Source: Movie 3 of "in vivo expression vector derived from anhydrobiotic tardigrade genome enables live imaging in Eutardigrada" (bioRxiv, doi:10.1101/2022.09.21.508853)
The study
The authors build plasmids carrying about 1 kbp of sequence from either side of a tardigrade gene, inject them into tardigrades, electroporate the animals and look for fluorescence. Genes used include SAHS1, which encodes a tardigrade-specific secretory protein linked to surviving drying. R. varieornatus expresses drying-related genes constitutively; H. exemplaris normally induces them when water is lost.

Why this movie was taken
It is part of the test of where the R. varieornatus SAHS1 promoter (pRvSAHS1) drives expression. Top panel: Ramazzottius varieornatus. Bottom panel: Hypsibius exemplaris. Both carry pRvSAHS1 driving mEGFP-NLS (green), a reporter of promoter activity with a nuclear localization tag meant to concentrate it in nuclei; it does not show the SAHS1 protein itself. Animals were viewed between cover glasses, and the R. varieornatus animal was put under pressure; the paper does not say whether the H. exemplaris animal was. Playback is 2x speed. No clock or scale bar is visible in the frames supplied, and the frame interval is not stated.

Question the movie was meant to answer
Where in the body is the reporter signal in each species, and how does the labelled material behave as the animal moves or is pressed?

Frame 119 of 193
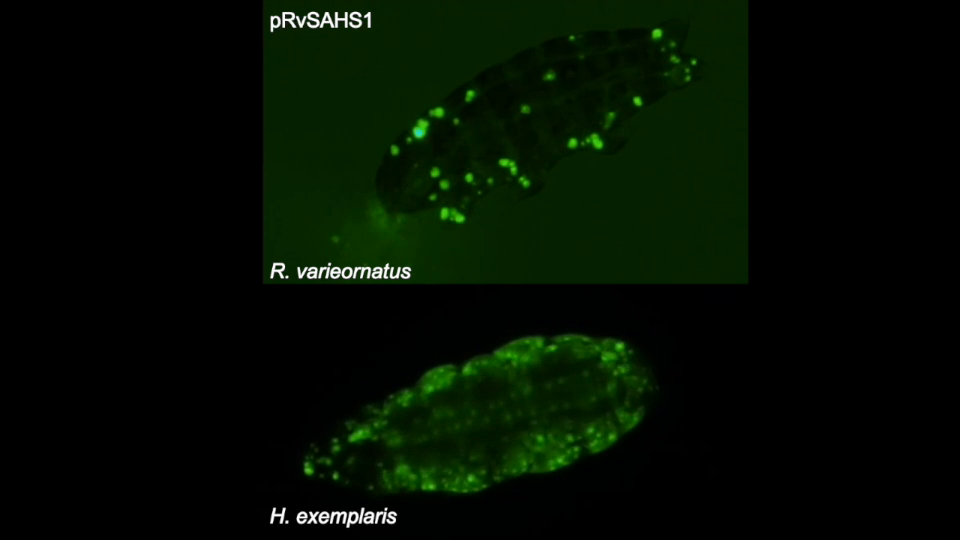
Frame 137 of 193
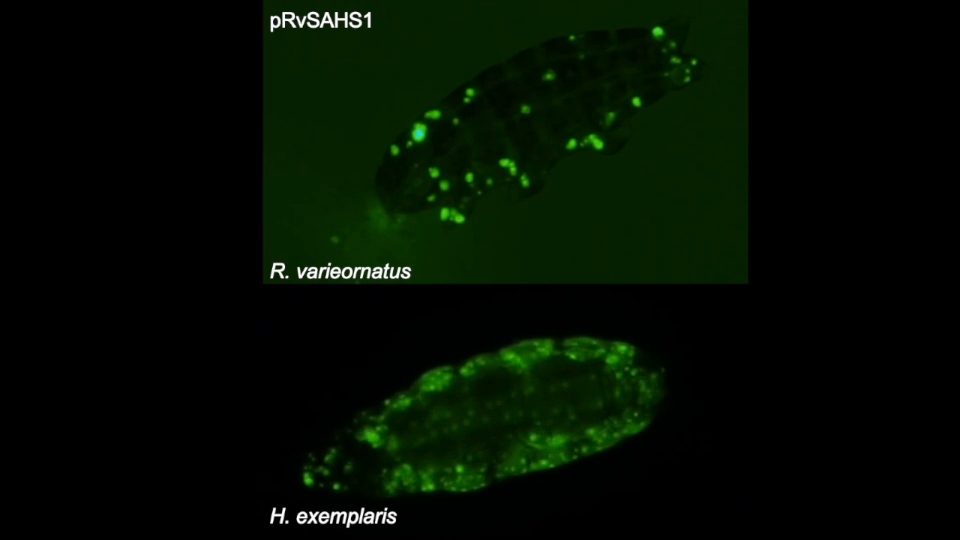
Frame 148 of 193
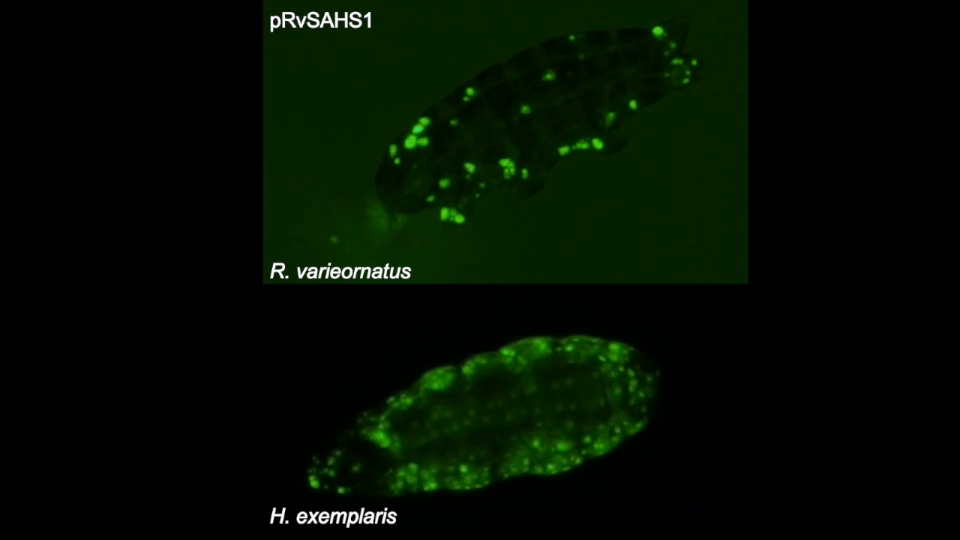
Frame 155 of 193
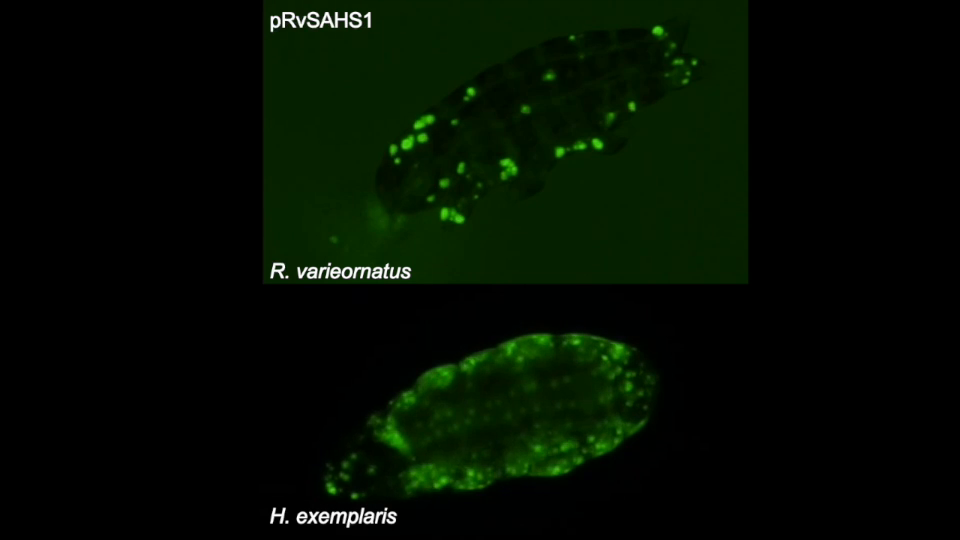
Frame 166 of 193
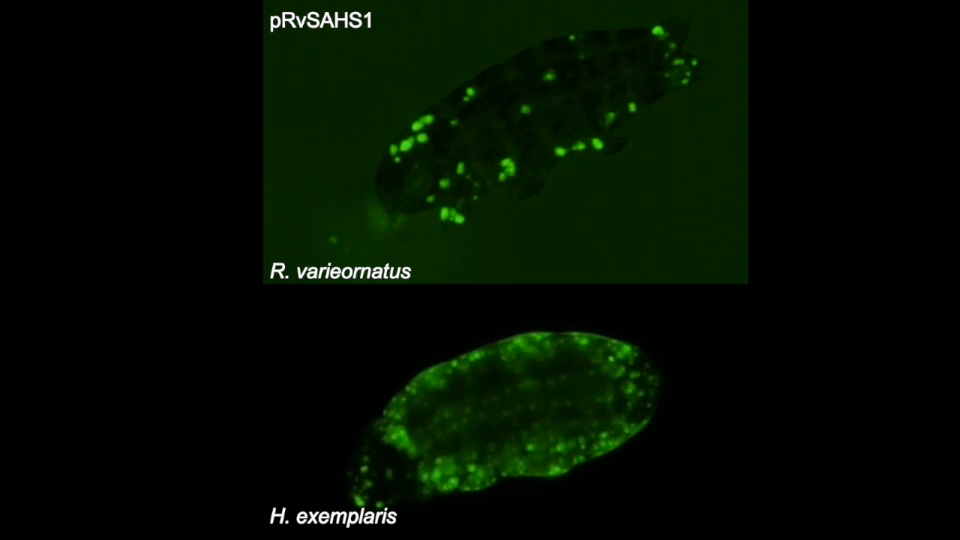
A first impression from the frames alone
A body-wide rearrangement of labelled cells occurs long after visible expulsion has stopped. Seen: after dozens of frames with little net movement, a bright body crosses behind the head, the packed front-flank cells separate, the middle-leg group regroups and the hind-leg cells string out, all within about ten frames. The outline barely changes and no new bright material appears outside. A similar body-wide reshuffle accompanied the first expulsion (about frames 70-77). Inference: one hydraulic event reached the whole cavity, perhaps from outflow of unlabelled fluid or cells, a muscle twitch, or a change in cover-glass pressure. If so, the absence of labelled loss does not mean flow has stopped.

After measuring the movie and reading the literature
Fluid may keep leaving after visible cell loss
In one pressed tardigrade, after glowing cells stopped coming out at the head, many of the glowing cells left inside suddenly shifted just as a dark patch opened outside the head, which suggests, but does not prove, that non-glowing body fluid was still escaping.

First, what went against the reading. Headward movement is not significant over 142-145 (14 of 20 bodies, p = 0.12). There is no bright rim as expected from a dark jet, and the fall in total glow outside is within the ordinary range. Fluid was never seen directly: brightfield, tracers, pressure and a clock are missing. I therefore lower outflow from about 75% to about 65%.

Storage cells float freely in the tardigrade body cavity, and the authors used their escape under pressure as proof. The question is what a later internal shift means, after bright material has stopped appearing.

The shift is real. Bright jets appear at the head at frames 71, 79, 90 and 99, then stop. Bodies are nearly still in frames 110-139; at 143 path length rises about fourfold, and it stays high to 152. Fixed body-wall spots and first-leg claw cells stay put, so the animal is not sliding. But it is not the whole animal at one instant: 14 of 35 continuously tracked bodies moved over 2 px, 9 of these 14 beginning at 143-144 and 5 creeping earlier, though all 14 have their largest step at 143-147. Movers lie from the front flank to the hind-leg region.

The evidence for outflow is outside the body. At 143-144 a dark patch opens in the fading glow, on the axis of earlier jets. Its sharpest drop, 6.6 grey levels, exceeds all 47 quiet windows (at most 1.9), and its edge spreads outward. Visible ejections have comparable headward counts (14/14, 16/20, 15/19, 11/17). Timing and place fit unlabelled cavity contents leaving by the same outlet. An internal twitch fits the weak direction data but not the dark patch; inflow fits the darkening but not the outward front.

The trigger is untested. One body lodged behind the head accelerated from 138 and broke free as the burst began, but other bodies crept too, so it may be plug or passenger. Sideways glass movement is unlikely; a vertical change would be invisible.

The source paper reports ejection by pressure but, in the passages and figures examined, no late shift or unlabelled loss; the published version could not be opened. What is new is this one late event and its simultaneous dark patch. Fluid leaving a pressed cavity is ordinary, so interest is modest. The lesson, for this animal only, is that an end to visible labelled loss need not mean that leakage ended. A cavity dye, particles in the medium, brightfield and a force record would decide it.

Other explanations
1. Cover-glass pressure change as trigger (compatible with outflow). FOR: the animal was pressed. AGAINST: wall spots, claw cells and an outside speck do not step at 143. A vertical change would be invisible. About 35% as trigger.

2. Unplugging. FOR: one behind-head body sat from about 107-113 to 142, accelerated from 138 and broke free at 142-143. AGAINST: 5 of 14 tracked movers, including flank and hind-leg bodies, also crept before 143, so it may be a passenger; it then moves away from the outlet. About 25% as trigger; 1 case.

3. Internal twitch or rearrangement without outflow. FOR: direction is not significant (14/20), no rim, no measurable extra change in total glow. AGAINST: does not by itself explain the sharp outside darkening; no shortening seen at usable outline points. About 20%.

4. Inflow of outside water. FOR: would darken the plume without a rim. AGAINST: early movement mainly headward; dark front spreads outward. About 8%.

5. Codec, splice or focus artefact. AGAINST: 143 is not a refresh frame and the change persists. About 2% for cell movement, 8% for the dark patch.

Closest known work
Nearest: source preprint 10.1101/2022.09.21.508853 (opened, passages). Same animal: labelled storage cells are ejected by pressure. Left as new: the late shift without labelled loss, with a simultaneous dark patch outside. PMC6086413 (opened, passages): storage cells float freely or sometimes adhere to tissue, which makes the movement expected; no flow. PMC10924213 (opened, passages): storage cells float freely; about proliferation. PMC9803713 and PMC9262925 (not opened, search entries): clogging and bursts at constrictions in non-living systems. PMC9945988 not openable. Searches showed no tracking of tardigrade storage cells during fluid loss.

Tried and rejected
Rigid shift: rejected by still wall spots and claw cells. Codec: refresh frames identified; 143 is not one. Head-directed motion as proof of outflow: dropped, 14/20, p = 0.12. Bright rim at 143 and change in total outside glow: tested, both within null. "Starts together everywhere": narrowed, 9 of 14 movers begin at 143-144. Body area: the mask dips at 143-144 then rebounds, altered by bright cells at the edge; no volume claim. Summed animal brightness (about 153 to 148 thousand): confounded by overlap and saturation. Leg-3 and belly edge probes failed.

